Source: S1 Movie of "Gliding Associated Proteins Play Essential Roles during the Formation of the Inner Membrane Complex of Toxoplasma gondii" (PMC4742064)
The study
The authors test what proteins of the glideosome, the motor complex anchored in the inner membrane complex (IMC) beneath the plasma membrane of Toxoplasma gondii, do while the parasite replicates inside host cells. They delete genes conditionally with rapamycin-activated DiCre.

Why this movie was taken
To follow live parasites after removal of gap40, which encodes a membrane protein of the IMC. Parasites growing in human foreskin fibroblasts carry a floxed gap40 and transiently express IMC1-tomato (red), which marks the IMC. Excision places YFP under the gap40 promoter, so YFP reports recombined parasites once it is expressed. Rapamycin (50 nM) was added after overnight expression; widefield imaging began 4 h later, one image every 7 min. The file plays the sequence twice: first with both channels, then red only, so the clock restarts partway. The printed clock is in minutes from the start of imaging, from 1 in the first frame to 351 in the last. Scale bar 5 µm. A control without excision is in a separate movie.

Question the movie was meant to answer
What happens to the IMC and to the organisation of the parasites over time after gap40 is excised, and when does YFP signal become detectable, if at all?

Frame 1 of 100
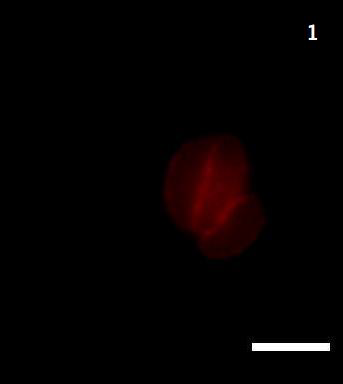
Toxoplasma tachyzoites are multiplying here inside a fibroblast, in a small cluster that presumably shares one parasitophorous vacuole. Beneath the plasma membrane of each parasite lies the IMC, a layer of flattened sacs supported on its cytoplasmic side by a filament meshwork that includes IMC1. This layer gives the cell its shape and anchors the glideosome, and it also serves replication. In endodyogeny, two daughters build new IMC scaffolds inside the mother, elongate there, and bud out wrapped in her plasma membrane. GAP40 spans the IMC membrane, so the experiment asks whether that layer can still be built and kept in order once the gene is gone. In unmodified parasites, GAP40 does not move from the mother's IMC into elongating daughters, which are supplied by new synthesis (PMC4134349). An assembly defect could therefore wait until the first daughters are built, and GAP40 or transcript made before excision could delay it further.

About 4 h after rapamycin, the parasites still look intact. IMC1-tomato outlines at least three smooth, plump cells, strongest where neighbours abut and two cortices lie side by side. A fourth parasite may sit out of focus, since synchronous doubling usually gives even numbers. I see no clear daughter scaffolds, although widefield blur could hide early ones. YFP is not detectable, which does not rule out excision, because the reporter must still be expressed and mature.

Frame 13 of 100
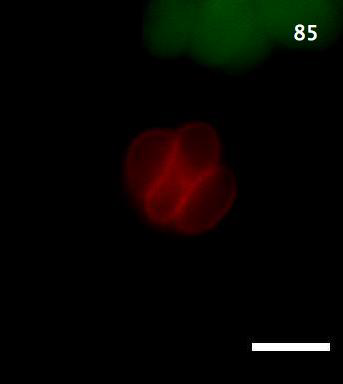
Recombined parasites have now begun expressing YFP in a neighbouring vacuole: the signal is barely detectable at 64 min, faint at 71 min and clearly stronger at 85 min, about 5.4 h after rapamycin. Drift into view alone is an unlikely explanation, because both vacuoles shift together and at the start the neighbours should have lain farther into view, yet no YFP was visible there. The neighbours show no detectable IMC1-tomato, as expected if transient transfection reached only some parasites. YFP fills their rounded lobes diffusely, so it reports excision but not the state of their IMC.

The followed parasites show no detectable YFP yet, leaving their excision unresolved. Their IMC still forms continuous, smooth cortices. The strip wedged between the outer two cells is about 7 µm long. It first looked like one elongated tachyzoite, but at 85 min a small closed oval shows at its lower end and a larger one at its upper end, so it is probably two parasites partly overlapping in depth. The bright haze between the ovals would then be overlapping cortices; I see no distinct daughter scaffolds. Residual GAP40 could still be supporting this IMC.

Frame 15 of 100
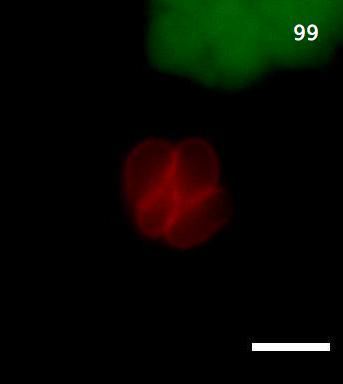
The recombined neighbours are still accumulating YFP. Their signal rises steadily from 85 to 99 min within the same rounded lobes, as expected while transcripts build up and new protein matures. Both vacuoles shift together, so drift brings more of the neighbours into view, but it does not by itself explain the brightening.

The IMC1-tomato parasites remain without detectable YFP about 5.6 h after rapamycin. They may be unexcised, or excised but slower to express the reporter. Their cortices now separate into four rounded lobes, which supports the earlier suspicion of a fourth parasite and fits two rounds of division from one founder. The shared borders shift slightly, probably through small tilts or focus changes as the cells rest against one another, and the right-hand parasite's outer cortex looks fainter, plausibly for the same reason. I see no collapse of the IMC and no clear daughter scaffolds, so the existing mother IMC is holding.

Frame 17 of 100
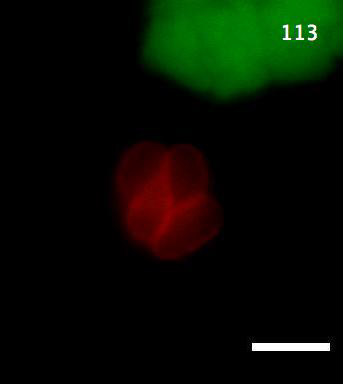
The recombined neighbours are still making YFP faster than they lose it. Their signal climbs at each time point from 99 to 113 min, about 5.9 h after rapamycin, with no plateau yet. The gap40 promoter is therefore active in these parasites, and maturing protein is probably adding to the rise. The lowest lobe looks more pointed, but with no IMC marker there I cannot tell a change in parasite shape from tilt or drift.

The IMC1-tomato parasites remain YFP-negative to the eye, so the growing contrast with their neighbours makes late or absent excision more plausible without proving it. Their four cortices stay closed and keep the same contacts, so the IMC is holding. The central parasite now has a hazier, more evenly filled interior at 113 min. This could be early daughter IMC assembly, but the outlines soften too, so defocus is the simpler explanation until discrete scaffolds appear.

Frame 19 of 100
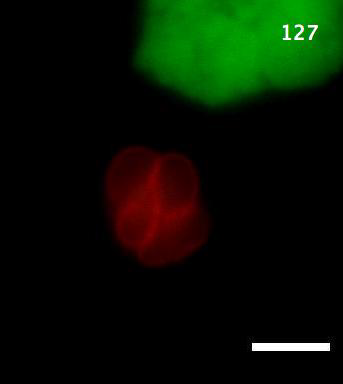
The recombined neighbours keep accumulating YFP, brightening again at both 120 and 127 min, about 6.1 h after rapamycin, with no plateau yet. Faint darker seams now show within the signal, probably boundaries between tightly packed parasites or spaces that exclude YFP. The pointed lobe keeps its shape, so it was not an early sign of progressive deformation.

The IMC1-tomato parasites still show no visible YFP, and their four cortices remain closed and in contact as both vacuoles drift together. The haze in the central parasite has not resolved into paired daughter scaffolds. Instead, the cortex of its lower end sharpens into a smooth oval, while the border between the two right-hand parasites blurs. Opposite changes in adjoining cells fit a slight tilt or focus shift, which weakens the case for daughter assembly. One small bud inside that oval would be hard to exclude in widefield, but the mother IMC shows no sign of breaking down.

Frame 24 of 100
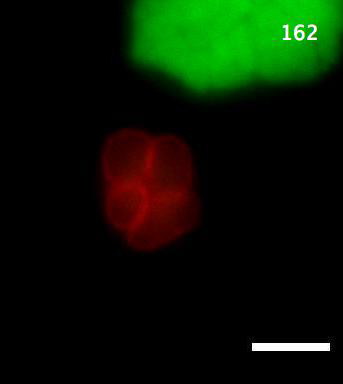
The recombined neighbours are still accumulating YFP, which is clearly brighter at 162 min, about 6.7 h after rapamycin, with no plateau. The IMC1-tomato parasites are probably making their first YFP as well. A very faint signal lifts off the noise at about 141 to 148 min and roughly doubles in most of the cells by 162 min. It lies inside all four cells and is slightly stronger in the two upper ones, while the gap toward the neighbours stays dark. It remains close to noise at any one time point and needs to strengthen before I would call these parasites recombined.

Their IMC is still holding. At 141 min the focal plane shifts so that only two upper parasites show as sharp ovals, but all four profiles return by 148 min, so nothing collapsed. The lower-left oval, about 2.5 µm wide, is now closed off from the cell above by its own cortex. I earlier read it as the central parasite's lower end, but it is better read as a separate parasite seen in cross-section. No paired daughter scaffolds are visible, so replication has not visibly advanced over these 35 min.

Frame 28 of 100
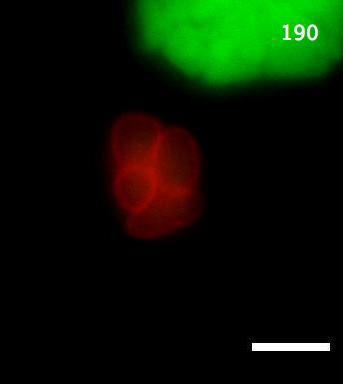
The followed parasites are probably making YFP themselves, which would mean that gap40 has been excised in at least some of them. The faint tint nearly triples between 162 and 190 min, about 7.2 h after rapamycin, in all four cells and most strongly in the two upper ones. Stray light from the bright neighbours is a poor explanation, because the gap between the vacuoles stays dark while the tint stays within the IMC1-tomato outlines. It remains weak. The neighbours' own rise has slowed, adding only about 6% over these 28 min. They became detectable roughly 80 min sooner and brightened faster, so excision, expression or parasite number evidently varies between vacuoles.

Loss of the gene, if it has occurred, has not yet visibly disturbed the IMC. All four cortices persist, and the lower-left one now closes as a smooth ring. The straight border beside it fades in the same step, which fits a small tilt or focus change. No paired daughter scaffolds are visible, and residual GAP40 may still be supporting the mother IMC.

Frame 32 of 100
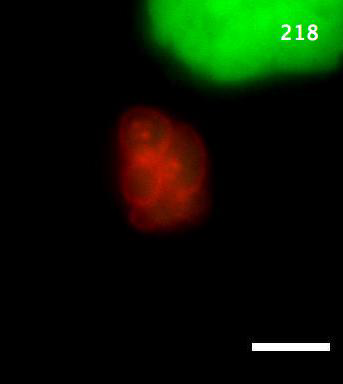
The followed parasites are probably starting endodyogeny, putting IMC1 into new daughter scaffolds while the mother IMC still encloses them. In the upper-left cell, a faint internal ring about 1 µm across appears at 197 min, persists, and resolves into a bright spot by 218 min, about 7.6 h after rapamycin. A second small curved structure near that cell's lower end at 211 min could be the sister bud, but it then merges into a bright patch where the cells meet. A similar focus appears inside the right-hand cell's inner border at 218 min. Persistence and growth over several time points argue against a focus change alone, though disordered IMC1 deposits are not excluded.

The YFP tint strengthens within these cells, making gap40 excision more convincing. Loss of the gene has therefore probably not blocked the start of daughter assembly, perhaps because residual GAP40 remains. The outer mother cortices stay closed, while the inner borders blur.

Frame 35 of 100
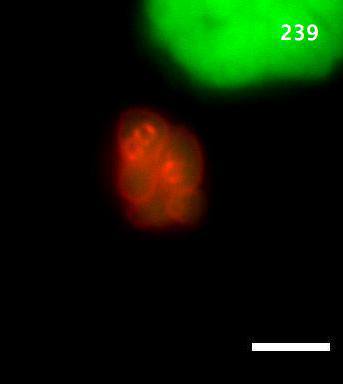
The followed parasites are now clearly in endodyogeny, and the upper-left cell is assembling two daughter IMC scaffolds. IMC1-tomato, still hazy there at 225 min, forms a pair of short bright bars at 232 min, as expected for a small cup cut lengthwise. By 239 min, about 8 h after rapamycin, two adjacent ring-like structures, each about 1 µm across, lie within its cortex. The right-hand cell's diffuse focus resolves into a similar ring, its sister perhaps out of plane. This near-synchrony and pairing make disordered IMC1 deposits less likely.

The YFP tint also doubles between 218 and 239 min, so gap40 has very probably been excised in cells that can still start and shape daughter buds, perhaps using residual GAP40. Whether these buds can elongate into stable daughters remains open. The mother cortices persist, as expected this early. The lower cells show no clear buds. A rounded lobe at the lower-right cell's outer end contains YFP but only weak IMC1; it could be part of that cell with poorly visible cortex, or another parasite deeper in the vacuole.

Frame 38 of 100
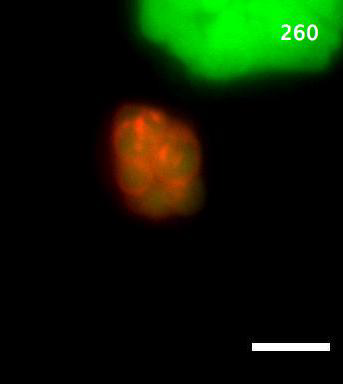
The upper parasites are probably extending their daughter buds, with IMC1 scaffolds lengthening from small rings into open-ended cups. In the upper-left cell the two rings widen by 246 min, then give way to longitudinal walls. By 260 min, about 8.3 h after rapamycin, a bright central line trails about 2 µm into the cell, with shorter segments on either side. This could be two daughters sharing an abutting wall, though tilt could also turn rings into lines. The right-hand cell's ring likewise becomes a bar with a fainter arm. I cannot yet tell normal elongation from the first loss of scaffold order.

YFP is now unmistakable throughout the cluster, including the lower lobes, so gap40 excision in this vacuole is no longer in serious doubt. Remaining GAP40 may still support budding. The mother cortices persist but look hazier, and a diffuse IMC1 patch appears beside the lower-right lobe at 246 min, too indistinct to call a bud.

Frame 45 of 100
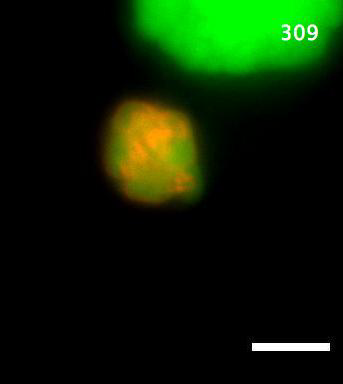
The parasites' new IMC is probably losing its order, with daughter scaffolds failing to become elongated, separate outlines. IMC1-tomato first appears in more foci at 267 min, including near the upper-right cortex and beside the lower-left oval. From 281 min, the foci in the right-hand cell give way to a broad, irregular mass instead of paired cones, and this mass persists to 309 min, about 9.2 h after rapamycin. Normal daughters elongate inside the mother for about 3 h (PMC4134349). At roughly 110 min after the first internal ring, emergence is not due, but paired lengthening outlines should show, and I cannot see them. The lower-left ring is still partly visible at 295 min and then fades, though blur makes that loss harder to judge.

A broken ring about 1 µm across persists in the lower-right lobe from about 274 min, either a later bud or a misshapen scaffold. From about 302 min, YFP there reaches slightly beyond the IMC1 outline, unlike along most of the cluster. YFP more than doubles throughout the cluster, so the gap40 promoter remains active. Daughters normally need newly made GAP40, so exhausted transcript or unassembled protein could explain why budding begins but then falters. The line and segments at 260 min may have been early disorder.

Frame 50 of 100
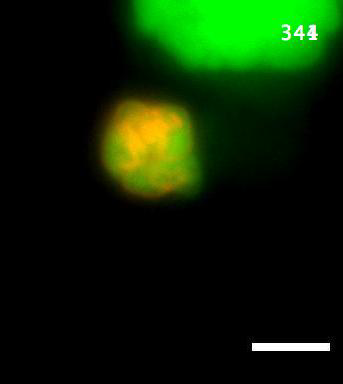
The parasites' IMC remains disordered, and what began as paired daughter scaffolds has not produced recognisable daughter outlines. Between 309 and 344 min, about 9.7 h after rapamycin, the two IMC1-rich patches flanking the upper cells' diagonal seam broaden and meet in one irregular mass with short arms. IMC1-tomato itself brightens and joins there, so YFP overlay does not create the merging. In the lower-right lobe, the broken ring blurs by 323 min and leaves diffuse IMC1, small foci and faint arcs, which favours a misshapen scaffold over a maturing bud. Thin mother cortex still follows parts of the cluster's edge. Emergence would not normally be due this soon, so its absence says little; the irregular mass in place of paired outlines is the stronger sign. Overlapping daughters out of focus could look similar.

YFP keeps rising and fills the cluster almost evenly; the rounded pockets along both flanks stand out because IMC1 is sparse there, not because YFP collects there. Beside the lower-right cell, a YFP-filled lobe now clearly extends past the IMC1 outline, to about 1.5 µm² by 344 min. Cytoplasm may be spreading where IMC no longer lines the plasma membrane, though no membrane marker shows this, and some YFP haze beside it is unexplained. Continued YFP accumulation argues against simple cell death.

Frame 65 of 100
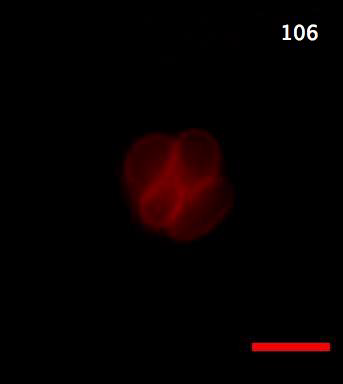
The parasites appear again as they were before budding: the clock has restarted, and the movie now replays the same images with IMC1-tomato alone. The replay's printed clock runs 14 min late after a blank first image, so the one marked 106 min was taken at 92 min, about 5.5 h after rapamycin. Without the YFP overlay, IMC1-tomato traces four closed, smooth cortices, brightest where neighbours abut. Their IMC was therefore still organised when the neighbouring vacuole had already switched on YFP. The lower-left oval has a slightly fuller interior, but no paired scaffolds, so endodyogeny was not yet evident. The neighbours give no visible IMC1 signal, supporting the view that they lack the marker.

The cluster covers roughly 34 µm² here and is not clearly larger at 344 min, though widefield cannot measure depth. Missing enlargement alone does not show failed division, because daughters normally lengthen inside the mother for about 3 h and emerge only afterwards (PMC4134349).

The lower-right cell is already one of the four here, so the lobe seen near 239 min need not have been an extra parasite.

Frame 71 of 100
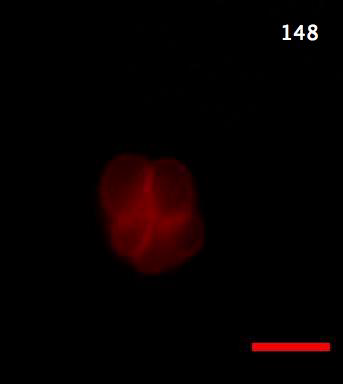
The parasites are still maintaining their mother IMC, with no visible sign of replication up to 134 min (printed 148), about 6.2 h after rapamycin. IMC1-tomato keeps tracing four closed cortices. It stays strongest where neighbours abut, and the short bright line between the two upper cells at 134 min is best read as their paired cortices seen edge-on. The parasites drift and turn slightly as one unit, as expected for cells held together in a single vacuole rather than moving independently.

The lower-left parasite's interior fills with haze at 113 min (printed 127), clears to a ring by 127 min and softens again. That reversal fits tilt or focus, not daughter assembly, which should produce lasting paired scaffolds. These images precede the first YFP signal in this vacuole at about 141 to 148 min, so they show its IMC before excision becomes visible. They cannot say whether a finished IMC does without new GAP40.

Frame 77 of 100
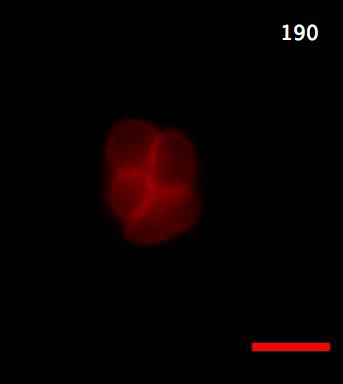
The parasites are still holding their mother IMC intact, with no convincing daughter scaffolds by 176 min (printed 190), about 6.9 h after rapamycin. IMC1-tomato keeps tracing four closed cortices, and the shared borders stay brightest where two cortices are pressed together. The faint YFP in these cells, rising from about 148 min, therefore appears while their IMC still looks ordered. If that tint reports excision, losing the gene does not promptly dismantle existing IMC. This fits other work in which GAP40 already placed in a mother's IMC stays put while new GAP40 goes only to daughters (PMC4134349), so the finished layer may simply keep what it has.

A small dark gap shows where the cells meet from about 155 to 169 min and is hard to see by 176 min. It is probably a space between rounded cortices, brought in and out of view by slight tilt, rather than a break in the IMC. The lower pair blurs at 141 min and all four profiles return by 148 min, a focus change rather than a collapse.

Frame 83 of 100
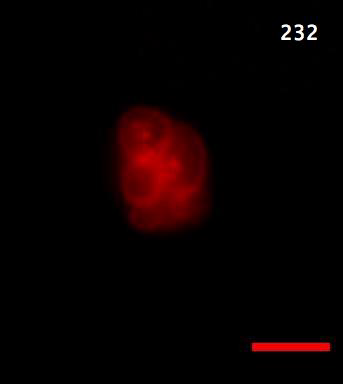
The parasites begin building daughter IMC inside their mothers after hours of stable cortices. IMC1-tomato still marks only cortices at 190 min (printed 204). A faint internal ring about 1 µm across appears in the upper-left cell at 197 min, is clearer at 204 min, and becomes a bright focus by 211 to 218 min, about 7.6 h after rapamycin. A second, hooked structure near that cell's lower end joins it by 211 min, as expected for two daughter buds. By 218 min the right-hand cell has a focus at its inner border. The stepwise gain favours assembly over refocusing, although the blurring inner borders show that tilt contributes.

The outer cortices and the lower-left ring persist, so budding starts within an intact mother IMC. In normal parasites, GAP40 joins a daughter scaffold before IMC1 does (PMC4134349), so initiation probably preceded these foci. Because YFP came earlier still, GAP40 made before excision may have supported initiation, or initiation may not need it.

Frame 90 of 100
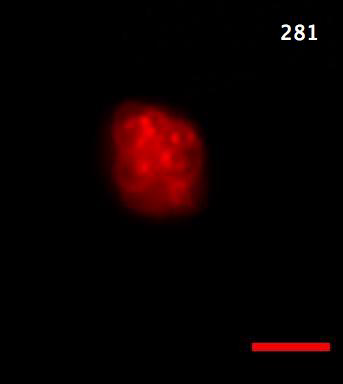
The parasites carry budding forward, then lose the tidy paired arrangement as IMC1 accumulates in scattered deposits. In the upper-left cell, foci become two short parallel bars at 232 min (printed 246) and small rings by 239 min, as expected for daughter cups. Irregular pieces follow at 253 min, then a bright line about 2 µm long beside a small ring at 260 min. By 267 min, about 8.5 h after rapamycin, foci lie across the upper cells and near the lower-left one, whose cortical ring still shows faintly, and outer cortices look weak against the brighter interior. YFP overlay cannot explain this pattern.

More IMC1 is reaching the cells' interior as its layout worsens, so supply of IMC1 does not seem to be what fails. Disordered scaffold growth, perhaps because newly made GAP40 is scarce, fits this. Crowded buds at several depths remain possible, since four cells in step could hold eight scaffolds.

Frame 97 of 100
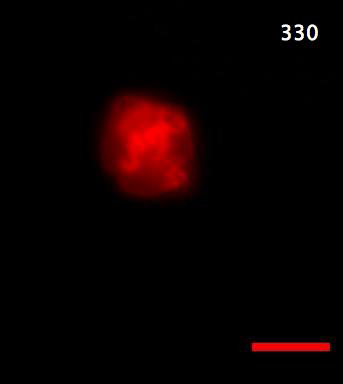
The parasites' new IMC is merging into coarse, irregular masses instead of resolving into paired daughter outlines. The scattered IMC1 foci are still distinct at 274 min (printed 288). They give way to a broad patch in the right-hand cell at 281 min, and by 316 min, about 9.3 h after rapamycin, this joins a second patch across the middle of the cluster. A dark cleft between the patches at 309 min closes by 316 min, so tilt or overlap in depth contributes.

Because this channel excludes the YFP overlay, the merging seen there was not just YFP masking IMC1. The lower-left ring stays partly visible until about 295 min and then fades, while thin cortex remains along the upper-left and lower edges of the cluster. The mother IMC is therefore not simply dismantled; the disorder lies mainly inside it. Scaffolds that cannot stay rigid or separate without enough GAP40 would probably look like this.

The lower-right cell keeps small rings or short bars from 281 to 316 min, so collapse is uneven, and some scaffold pieces persist there without visibly elongating.

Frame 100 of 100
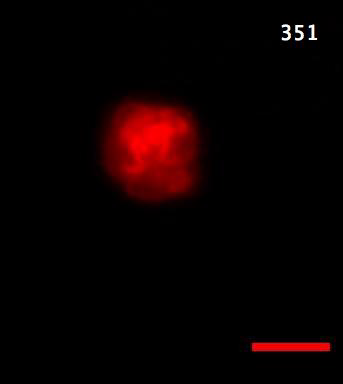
The parasites end the movie without recovering an ordered IMC. By the last replay image, taken at 337 min (printed 351) and about 9.6 h after rapamycin, IMC1-tomato forms one coarse mass across the upper cells, with short arms that shift slightly but never separate into daughter outlines. The small rings or bars in the lower-right cell fade into a diffuse patch with faint arcs between 316 and 330 min. This weakens my suggestion that scaffold pieces persist there, although local defocus could hide them.

The cluster stays compact at about 6.5 to 7 µm. About 140 min after the first internal ring, emergence would not normally be due, so its absence says little. Dividing parasites at this stage should instead contain two lengthening outlines. In the unexcised control, IMC1 keeps two smooth, closed outlines meeting along one straight border. Overall, the mother IMC outlasted the first YFP signal, and order failed only after budding began. This suggests that GAP40 is needed mainly to stabilise growing daughter IMC. The movie does not measure GAP40, and the control carries no printed clock for matching stages.

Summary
Toxoplasma tachyzoites divide by endodyogeny: two daughters build IMC scaffolds inside a mother before emerging. Four parasites in one compact cluster start with smooth, closed IMC1 cortices, about 4 h after rapamycin. A marker-negative neighbouring vacuole shows YFP from 64 to 71 min. In the followed parasites YFP lifts off the noise at about 141 to 148 min, strengthens in all four cells by 190 min and is unmistakable by 260 min. Their mother IMC still looks ordered when it appears.

From 197 to 239 min, IMC1 gathers into an internal ring, then foci and small paired rings in the upper-left cell, probably daughter buds. From about 267 to 281 min, foci scatter and coalesce into irregular patches, which form one coarse mass by 344 min. No paired daughter outlines emerge, although thin mother cortex persists at the cluster's edge and YFP keeps rising. From about 302 min, a YFP-filled lobe extends past the IMC1 outline at the lower right. GAP40 probably stabilises growing daughter IMC. The IMC1-only replay shows the same images under a clock printed 14 min late, so it adds no independent time points.

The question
The movie answers most of it. YFP becomes detectable: at 64 to 71 min in the neighbours, about 5.1 h after rapamycin, and at about 141 to 148 min in the followed vacuole, about 6.4 h after (frames 13, 24, 28, 38). This dates reporter detection, not excision or protein loss. The IMC is ordered up to about 190 min (frames 1, 24, 28, 77), starts probable daughter scaffolds from 197 to 239 min (frames 32, 35, 83), then becomes disorganised from about 267 to 281 min to the end (frames 45, 50, 90, 97, 100). The four distinct cells become a disordered cluster without recognisable daughters. Failure to emerge or enlarge is not itself evidence, since normal daughters emerge about 180 to 210 min after initiation (PMC4134349) and the movie ends about 150 min after the first ring. The evidence is the shape: the unexcised control keeps two smooth daughter outlines, while these cells do not. Scaffold collapse versus crowded, out-of-focus buds is not fully resolved, and one followed vacuole and unmeasured GAP40 limit attribution.

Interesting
1. The mother IMC outlasts YFP onset, and order fails only after budding begins. In normal parasites, mother GAP40 does not move into elongating daughters, which are built from new synthesis (PMC4134349). That would make the first daughters after excision the vulnerable ones. I am moderately sure of the sequence, less of the cause. Rapid depletion of GAP40 before and during budding, with its level measured, would separate maintenance from assembly.

2. YFP-filled cytoplasm ends up outside the IMC1 outline, reaching about 1.5 µm² at one corner by 344 min. In another movie of gap40-excised parasites, YFP lobes bulge well beyond the IMC1 outline, so the IMC may lose its hold on the plasma membrane. Confidence is low here, because the lobe could be an out-of-focus parasite lacking visible IMC1. A plasma membrane marker imaged in three dimensions would decide.

3. YFP keeps climbing to the end, while IMC1 signal rises by about half between 190 and 281 min and then levels off. The YFP rise shows no step when budding starts. Protein synthesis therefore continues while scaffolds fail, perhaps without a checkpoint that senses failed budding. This is tentative, because overlap, plasmid expression and partial saturation affect IMC1 brightness. Imaging nuclei, centrosomes and apicoplasts would show whether the division cycle continues.

